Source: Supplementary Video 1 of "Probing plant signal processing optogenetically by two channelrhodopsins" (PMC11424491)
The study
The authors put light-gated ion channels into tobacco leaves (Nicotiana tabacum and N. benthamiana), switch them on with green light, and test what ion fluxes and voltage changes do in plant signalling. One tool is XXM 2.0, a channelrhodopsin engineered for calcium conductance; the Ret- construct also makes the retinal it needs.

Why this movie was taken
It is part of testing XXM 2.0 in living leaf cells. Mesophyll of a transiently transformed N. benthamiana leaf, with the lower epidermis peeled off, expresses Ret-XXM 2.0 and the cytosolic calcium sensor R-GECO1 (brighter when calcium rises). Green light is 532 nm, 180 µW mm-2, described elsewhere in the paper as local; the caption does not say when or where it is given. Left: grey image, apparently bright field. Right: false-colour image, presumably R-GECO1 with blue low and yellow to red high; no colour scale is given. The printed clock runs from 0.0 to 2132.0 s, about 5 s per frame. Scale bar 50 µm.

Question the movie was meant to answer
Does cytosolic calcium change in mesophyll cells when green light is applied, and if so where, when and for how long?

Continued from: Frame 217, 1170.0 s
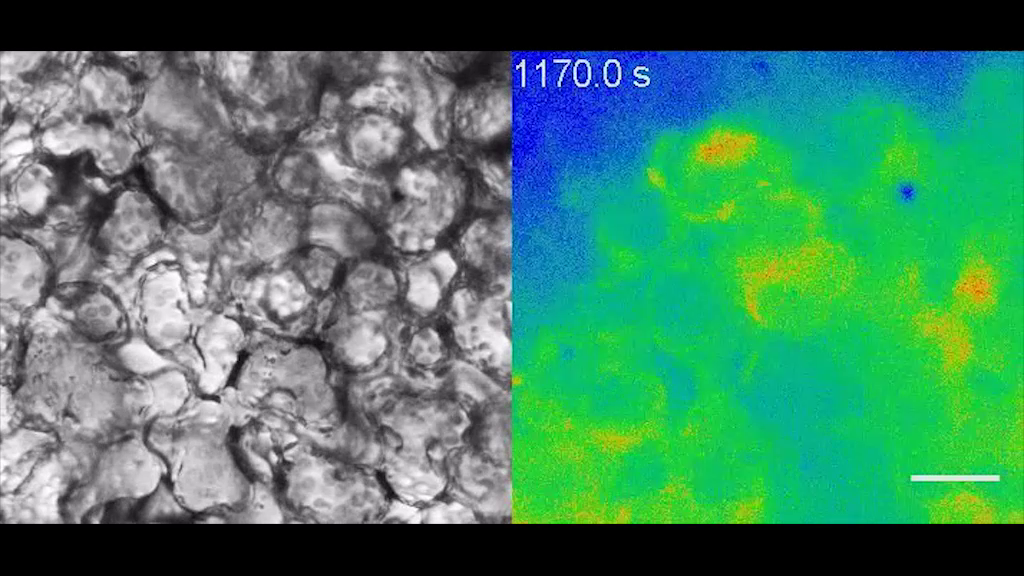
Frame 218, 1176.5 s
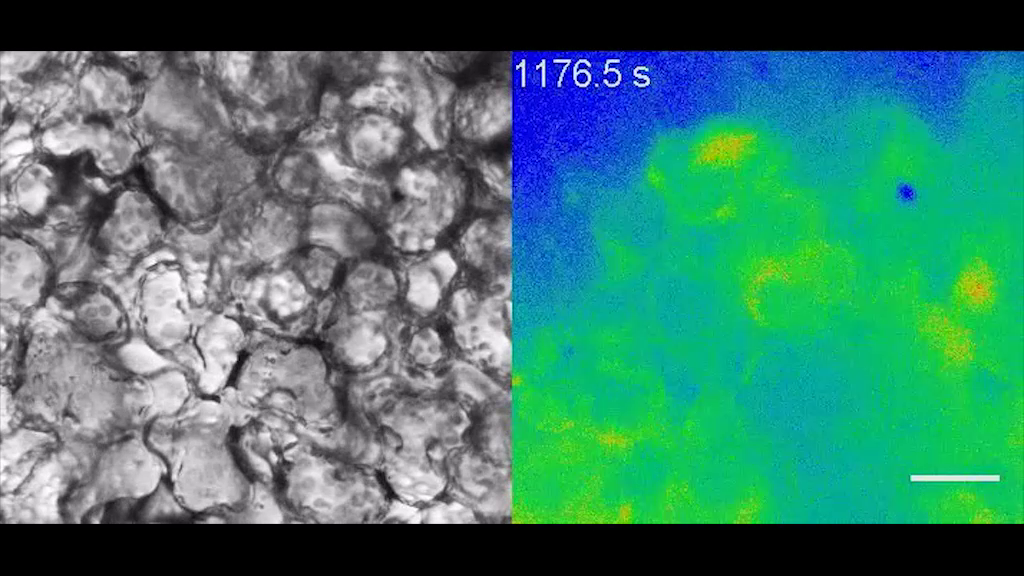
Cytosolic calcium probably keeps falling in the seconds after the green-light mark disappears, as pumps and exchangers clear calcium that closing XXM 2.0 channels no longer replace. R-GECO1 dims by about as much in this second 6.5 s step as in the first. The rounded cell's lower arc shrinks to a small spot and its main patch weakens, while the central cell loses most of its upper edge and keeps only a thin crescent. The pair of sites to the right and the lower cells also fade, though the compact right-hand spot remains among the strongest. The tissue as a whole is now back near its level before the light.

Two equal steps lean toward clearance. Direct excitation should vanish at once, and even light-activated states of purified R-GECO1 decay with half-lives under a second (PMC3586699). The test is not decisive, because the light might have ended partway through the first step. Slow channel closure may share in the time course: XXM 2.0 closes over seconds in other cells (PMC12504666). The fall occurs across separate cells without a front, as expected if each cell loses its own influx, and bright-field outlines are unchanged.

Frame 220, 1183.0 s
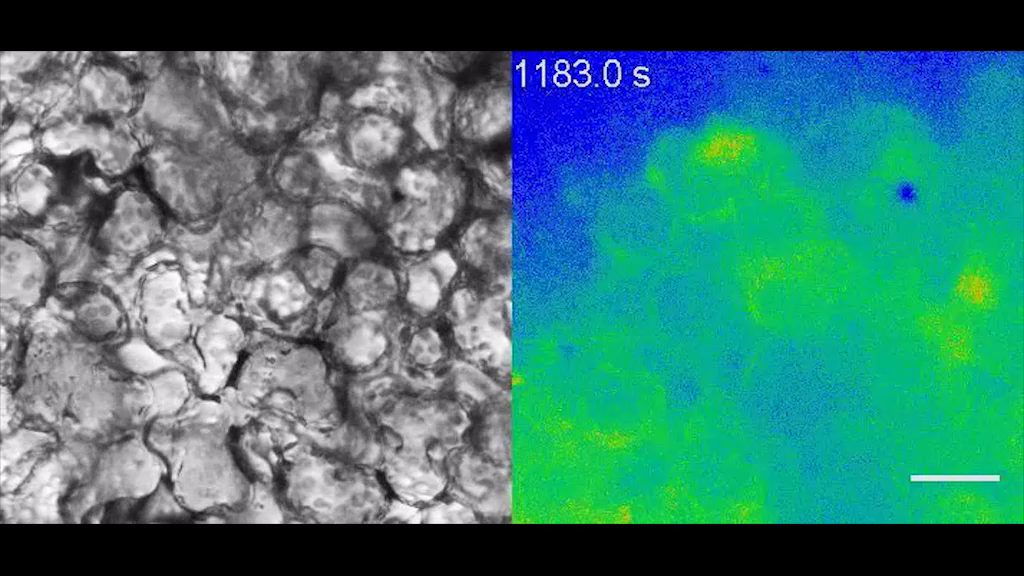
Cytosolic calcium very probably goes on falling in these mesophyll cells for a third 6.5 s step after the green-light mark vanished. R-GECO1 fades most clearly in the central cell, whose crescent has broken into faint remnants, and in the sites to its right, where the compact spot shrinks but remains among the brightest. The rounded cell's patch and the lower cells' bright sites weaken too. In most cells the signal has now passed below its level just before the light; the compact spot is only back near that level.

An optical loss at switch-off should have been complete within the two previous steps, so this further decline strengthens the case for calcium clearance. The slow tail probably reflects pumps and exchangers removing calcium, perhaps while XXM 2.0 finishes closing; purified R-GECO1 releases calcium within a fraction of a second (PMC3586699), too fast to set this pace. The cells dim together without a front, and bright-field outlines hold. Passing below the starting level suggests export now exceeds the resting leak, although sensor bleached during the light would lower the signal in the same way.

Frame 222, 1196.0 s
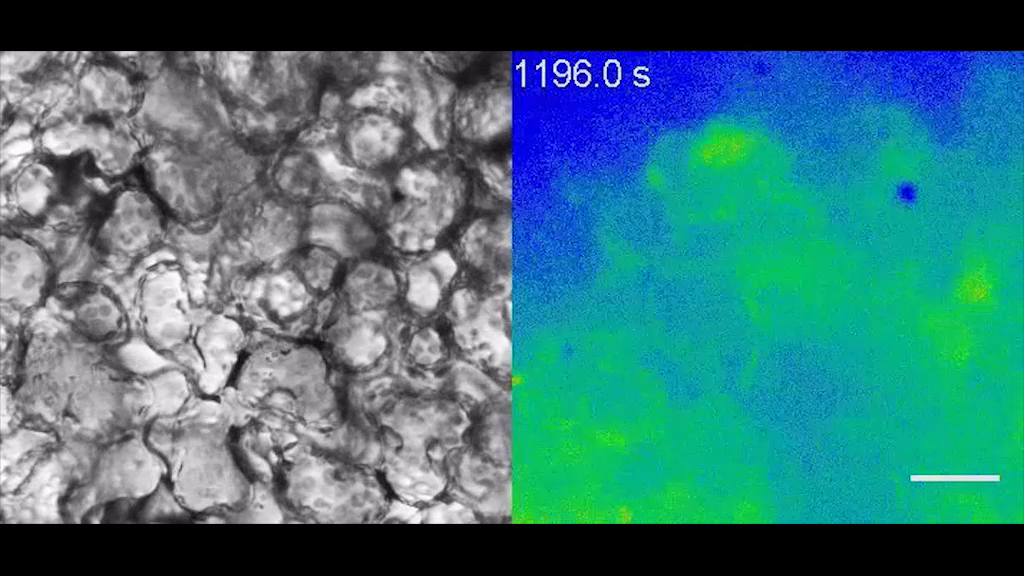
Cytosolic calcium probably continues to fall about 26 s after the green-light mark disappeared, as pumps and exchangers clear what XXM 2.0 let in. R-GECO1 dims over both successive 6.5 s steps, though by less each time: the central cell's crescent fades almost into the surrounding haze, the compact right-hand spot loses its strong core, and the rounded cell's patch weakens while staying among the brightest. The lower cells fade less. A decline lasting four or five steps is too slow for an optical loss at switch-off, so clearance now looks the main cause, perhaps with slow channel closure.

The signal is now below its level before the light in all the cells, most strongly in the central cell and near the scale bar and least in the lower cells on the other side. Calcium-stimulated pumps could overshoot in this way, but bleaching of the sensor during the light would look the same; later recovery would favour the pumps. Bright-field outlines are unchanged.

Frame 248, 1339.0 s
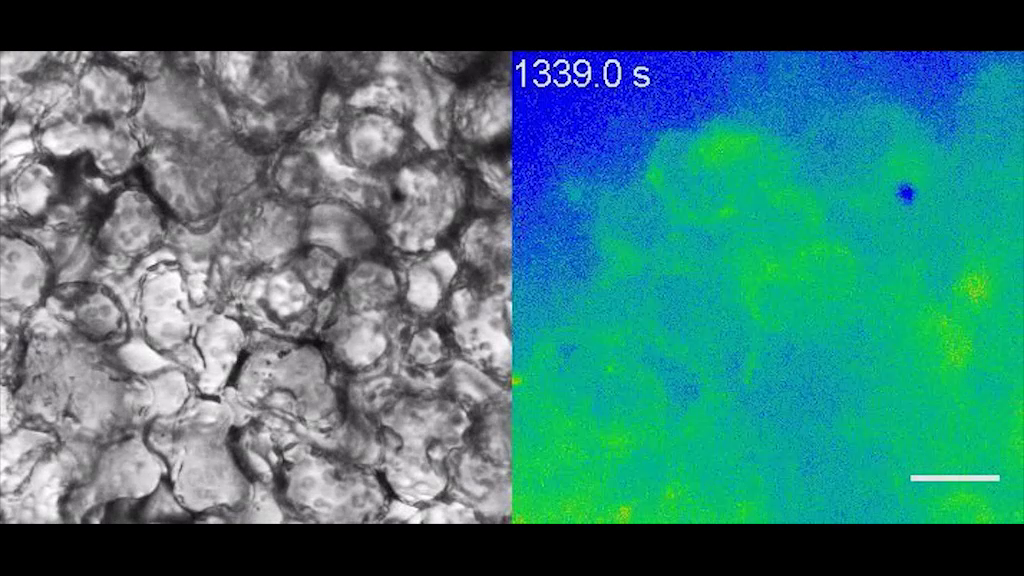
Cytosolic calcium probably reaches its low point roughly 45 to 90 s after the green-light mark vanished, then creeps up in nearly all cells without new marked light. R-GECO1 in the rounded cell's patch and the compact right-hand spot fades until about 1240 to 1270 s, slightly later than in most other sites. At the bottom the tissue signal lies below its level before the light by about a quarter of the peak rise on the display scale. By 1339 s the right-hand pair has brightened again, the central cell's patch and upper edge re-emerge from the haze, and the rounded cell's patch has also begun to recover, though it remains weaker than at 1196 s.

A dip followed by a partial return favours the overshoot idea: pumps stimulated by high calcium may keep exporting for a while, then relax as calcium falls, letting the normal leak restore the resting level. A second possibility is that cells still depolarised after the light admit less calcium through hyperpolarisation-activated channels, which leak calcium in resting plant cells (PMC7312177); the movie does not report voltage. Permanent bleaching alone could not produce the return, but slowly reversible dark states of the sensor could. No front crosses the tissue, and bright-field outlines hold.

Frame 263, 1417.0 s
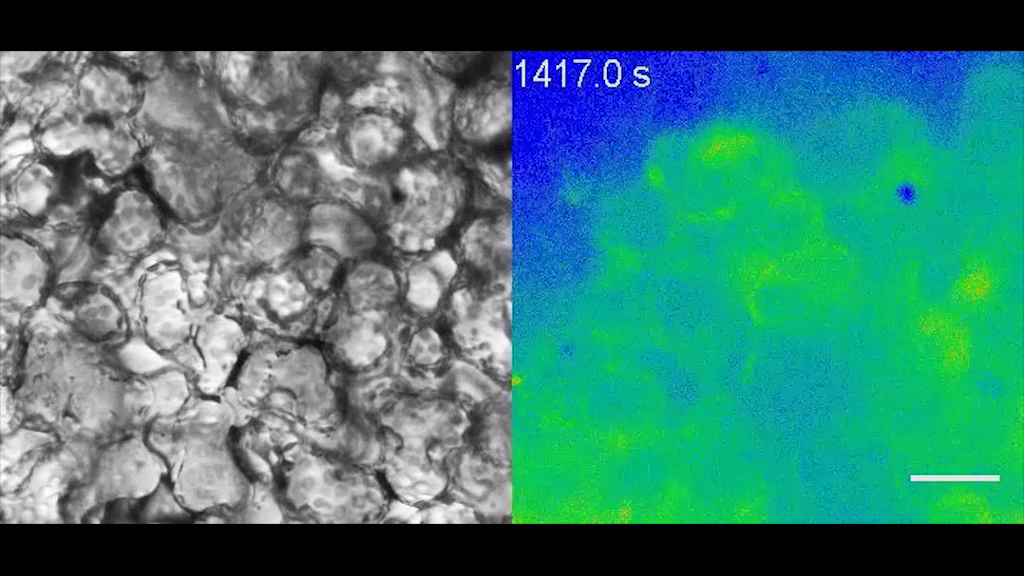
Cytosolic calcium probably continues its slow return toward rest in nearly all the mesophyll cells, about three to four minutes after the green-light mark vanished. The rounded cell's R-GECO1 patch keeps strengthening and regains a brighter core by 1391 to 1404 s. The central cell's patch and lower edge become clearer, and the right-hand pair is distinctly stronger. The gain is gradual and shows no sign of levelling off by 1417 s, when the signal in the bright sites is still below its level before the light.

This rise over minutes, without a front or renewed light mark, fits export relaxing while resting leak refills the cytosol in each cell. The lower cells hardly brighten, but they also dimmed less after the light, so they may simply have less to recover. Reversible sensor dark states or a small focus change could still contribute. Bright-field outlines hold, so the cells show no visible collapse after their calcium load.

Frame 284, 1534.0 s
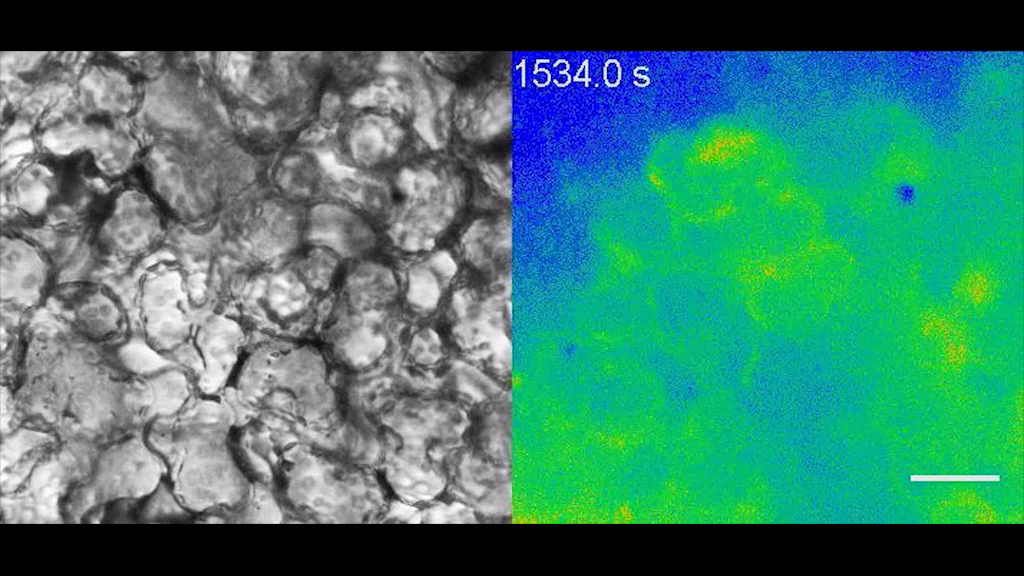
Cytosolic calcium probably continues its slow climb back toward rest, now about four to six minutes after the green-light mark vanished. In the rounded cell, the R-GECO1 patch strengthens gradually and holds a brighter core from about 1495 s, and its side rim and lower arc brighten with it. The central cell's patch and upper edge also gain. The right-hand pair brightens until about 1460 s and then pauses.

Cells recover at different rates, with no front passing between them, which fits each cell resetting its own balance of leak and export. The nearly dark area barely brightens, arguing against a general rise in excitation or background. The late frames are grainier, which may exaggerate the bright cores, and reversible sensor dark states could still contribute. With no renewed light mark, this looks like slow recovery rather than a second XXM 2.0 response. Bright-field outlines hold.

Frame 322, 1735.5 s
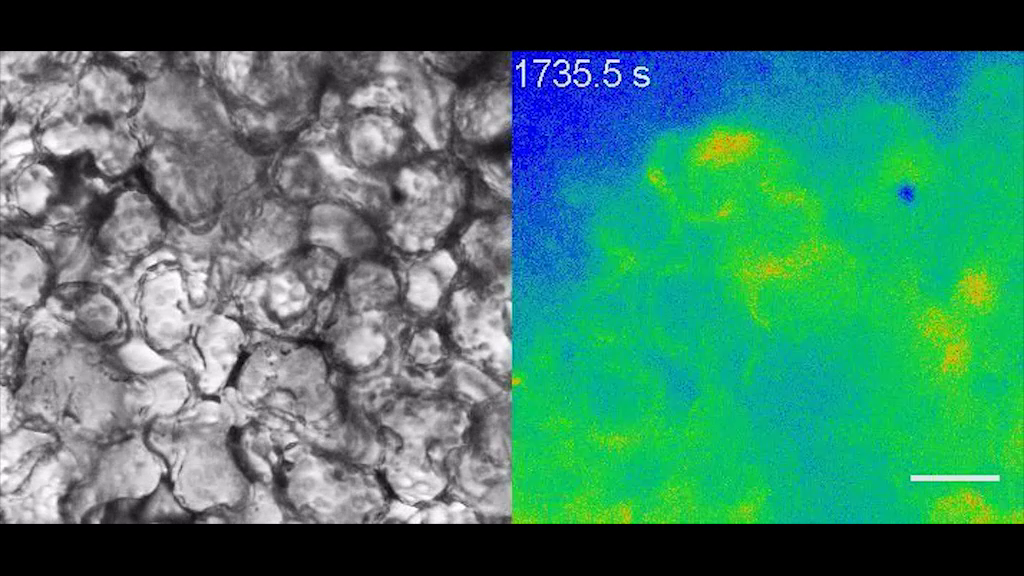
Cytosolic calcium probably completes its slow return in most mesophyll cells, about six to nine and a half minutes after the green-light mark vanished, and in several the signal ends somewhat above its level just before the light. In the rounded cell, the R-GECO1 patch gains a fuller bright core by about 1664 s and then changes little beyond flicker. The central cell's patch goes on strengthening in steps until about 1720 s. The right-hand group, which had stalled, brightens again mainly between about 1550 and 1590 s and later a little more, as does the cell near the scale bar.

Slowing gain is what would be expected as export falls back to match resting leak, although slow recovery of the sensor from reversible dark states, or new sensor synthesis, could give a similar curve. Such a full recovery means that permanent bleaching cannot have caused much of the earlier fall. The dim neighbour's side patch does not brighten and the nearly dark area stays dark, so a general increase in excitation is unlikely. The central cell's lower edge becomes sharper, perhaps through moving cytosol or a small focus shift. No front crosses the tissue, and bright-field outlines hold, so the cells appear to have tolerated the stimulus.

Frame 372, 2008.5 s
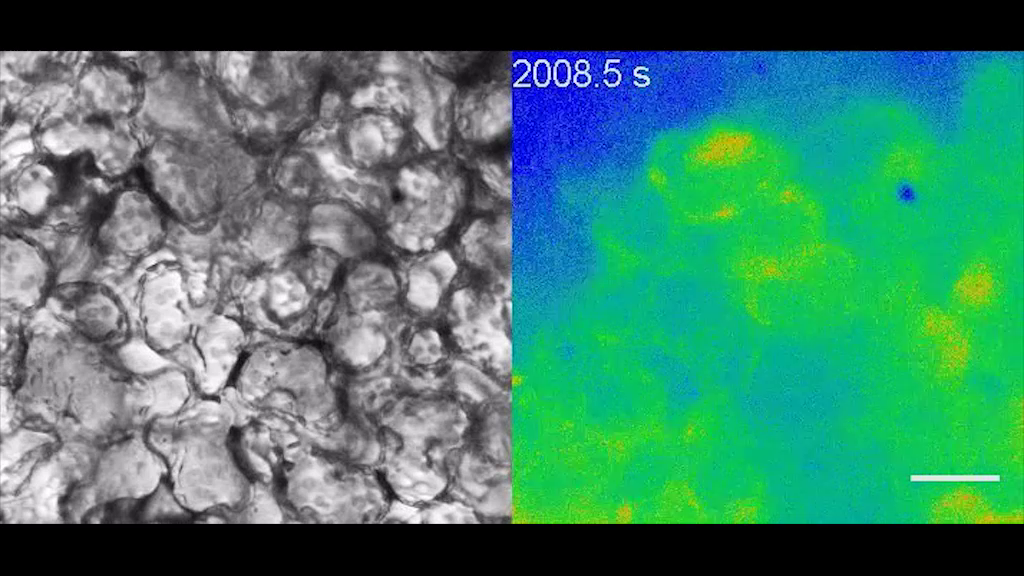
Cytosolic calcium has probably settled in most of these mesophyll cells, about nine and a half to fourteen minutes after the green-light mark vanished. R-GECO1 in the rounded cell's patch and lower arc varies only within flicker, so the slow recovery there seems to have ended, as expected once export again matches the resting leak. The right-hand group also stops gaining, and no cell shows a new transient or passes a signal to a neighbour. In most cells the plateau lies slightly above the level just before the light, by about a tenth of the peak rise on the display scale. Resting calcium may be a little higher, but more sensor or a slow focus drift would look the same, and the rounded cell had been this bright early in the movie.

The central cell is a partial exception: its patch and thin lower edge grow somewhat fainter and more diffuse after about 1872 s. Because neighbouring sites do not fade equally, this is more likely cytosol moving or a small focus shift than general bleaching, although a small local fall in calcium is possible. A steady plateau suggests that one bout of light did not leave XXM 2.0 conducting enough to keep driving calcium upward. Bright-field outlines still hold, so there is no visible late collapse.

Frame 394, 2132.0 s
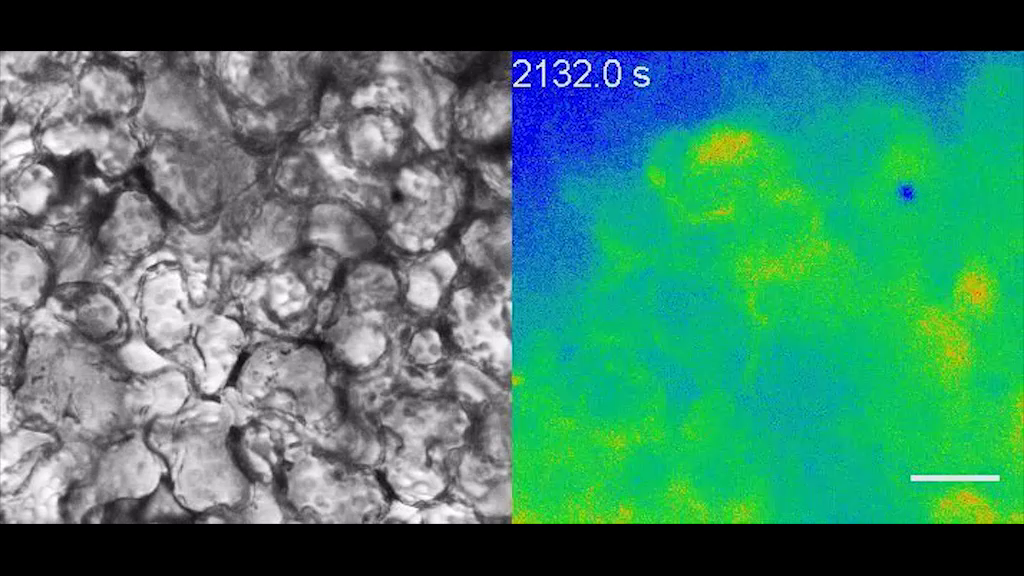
Cytosolic calcium probably stays at its new resting level in these mesophyll cells until the movie ends, 16 minutes after the green-light mark vanished. R-GECO1 in the rounded cell's patch and arc changes only within flicker, the right-hand group fluctuates without a trend, and no new transient or front appears. The central cell's patch shifts in shape but does not keep fading, so its earlier dimming was more likely moving cytosol or focus than a lasting fall in calcium.

Across the movie, many cells probably gained calcium together within seconds of the light mark, peaked about 25 to 65 s later depending on the cell, and fell back under light to a plateau still clearly above baseline. They then dropped below baseline within half a minute of the light's end and returned slowly over minutes to a level at or slightly above the start. That fits XXM 2.0 influx set against adjustable export, without visible relay between cells. Attributing it to the channel would need leaves expressing R-GECO1 alone, which would also reveal direct optical effects and bleaching. The cells keep their bright-field outlines, so they show no visible collapse.

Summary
XXM 2.0 gives leaf mesophyll cells a light-gated calcium entry path into a thin cytosol pressed around the vacuole. Pumps and exchangers oppose it, and R-GECO1 reports the balance. Cells held a near-steady baseline from 0 to 838.5 s, with small local drifts that probably come from settling tissue. When the green-light mark appeared (845.0 s), R-GECO1 rose across many cells within one frame and climbed over several steps to peaks between about 871 and 910 s, with the lowest cells later still. It then fell under the light, fast until about 990 s and slowly afterwards. At 1163.5 s it still stood above its level before the light by about 40% of the peak rise on the display scale.

The mark was gone at 1170.0 s. The signal fell with a time constant near 15 s, was below its starting level in most cells by 1183 s, bottomed at about 1215 to 1260 s, and returned over roughly seven to ten minutes. It then stayed at or slightly above the starting level until 2132.0 s. I saw no travelling wave, and measured cell widths stayed within about 1% of their size before the light.

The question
The movie answers it largely. Cytosolic calcium very probably rises in many mesophyll cells during green light and stays raised for its whole 325 s: the evidence is the stepwise climb after 845.0 s, peaks that differ between cells, and a decline after the light that takes several frames. Direct excitation of the sensor by 532 nm should appear and vanish in one frame. The first step after the light removed only about half of the plateau and the second was as large, so an optical share is at most partial. The nearly dark area follows the same rise, peak and decay as the cells, so it probably carries their out-of-focus light. The signal shows along rims and cytosol-rich patches. The illuminated area is not marked, so the movie cannot show whether the rise stays local. One field without a control lacking XXM 2.0 cannot prove that the channel is the cause.

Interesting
Signal falls while the light mark stays on (about 890 to 990 s), with a time constant near 80 s, to a raised plateau. Cells may be stimulating calcium export, since several plant pumps and exchangers need a calcium rise to activate (PMC5853299), or XXM 2.0 may be passing less. In HEK293 cells XXM 2.0 desensitised visibly only at 1 mW mm-2 or more (PMC13382327), stronger than here, but those pulses lasted under a second. Permanent bleaching is unlikely to be the main cause, because the signal later recovers fully. Recording channel current with calcium, with and without pump inhibition, would help.

Signal dips below the starting level after light (about 1183 to 1500 s), then recovers. Export may overshoot and relax, giving cells a short memory of the load, or lingering depolarisation may reduce the normal calcium leak. The dip is clear, but reversible sensor dark states could explain it; R-GECO1 is known to photoswitch (PMC3586699). Leaves with R-GECO1 alone, a calcium-insensitive red protein, voltage recording and a second light pulse during the dip would test this.

Cells peak and recover at different times: dim neighbours and the cell near the scale bar first, then the central cell, the rounded cell and a compact right-hand spot, with the lowest cells slow throughout. The compact spot may be a nucleus or thick cytosol that clears calcium slowly, but this is a guess, and expression or local light could contribute. A nuclear marker and a ratiometric sensor would test it.

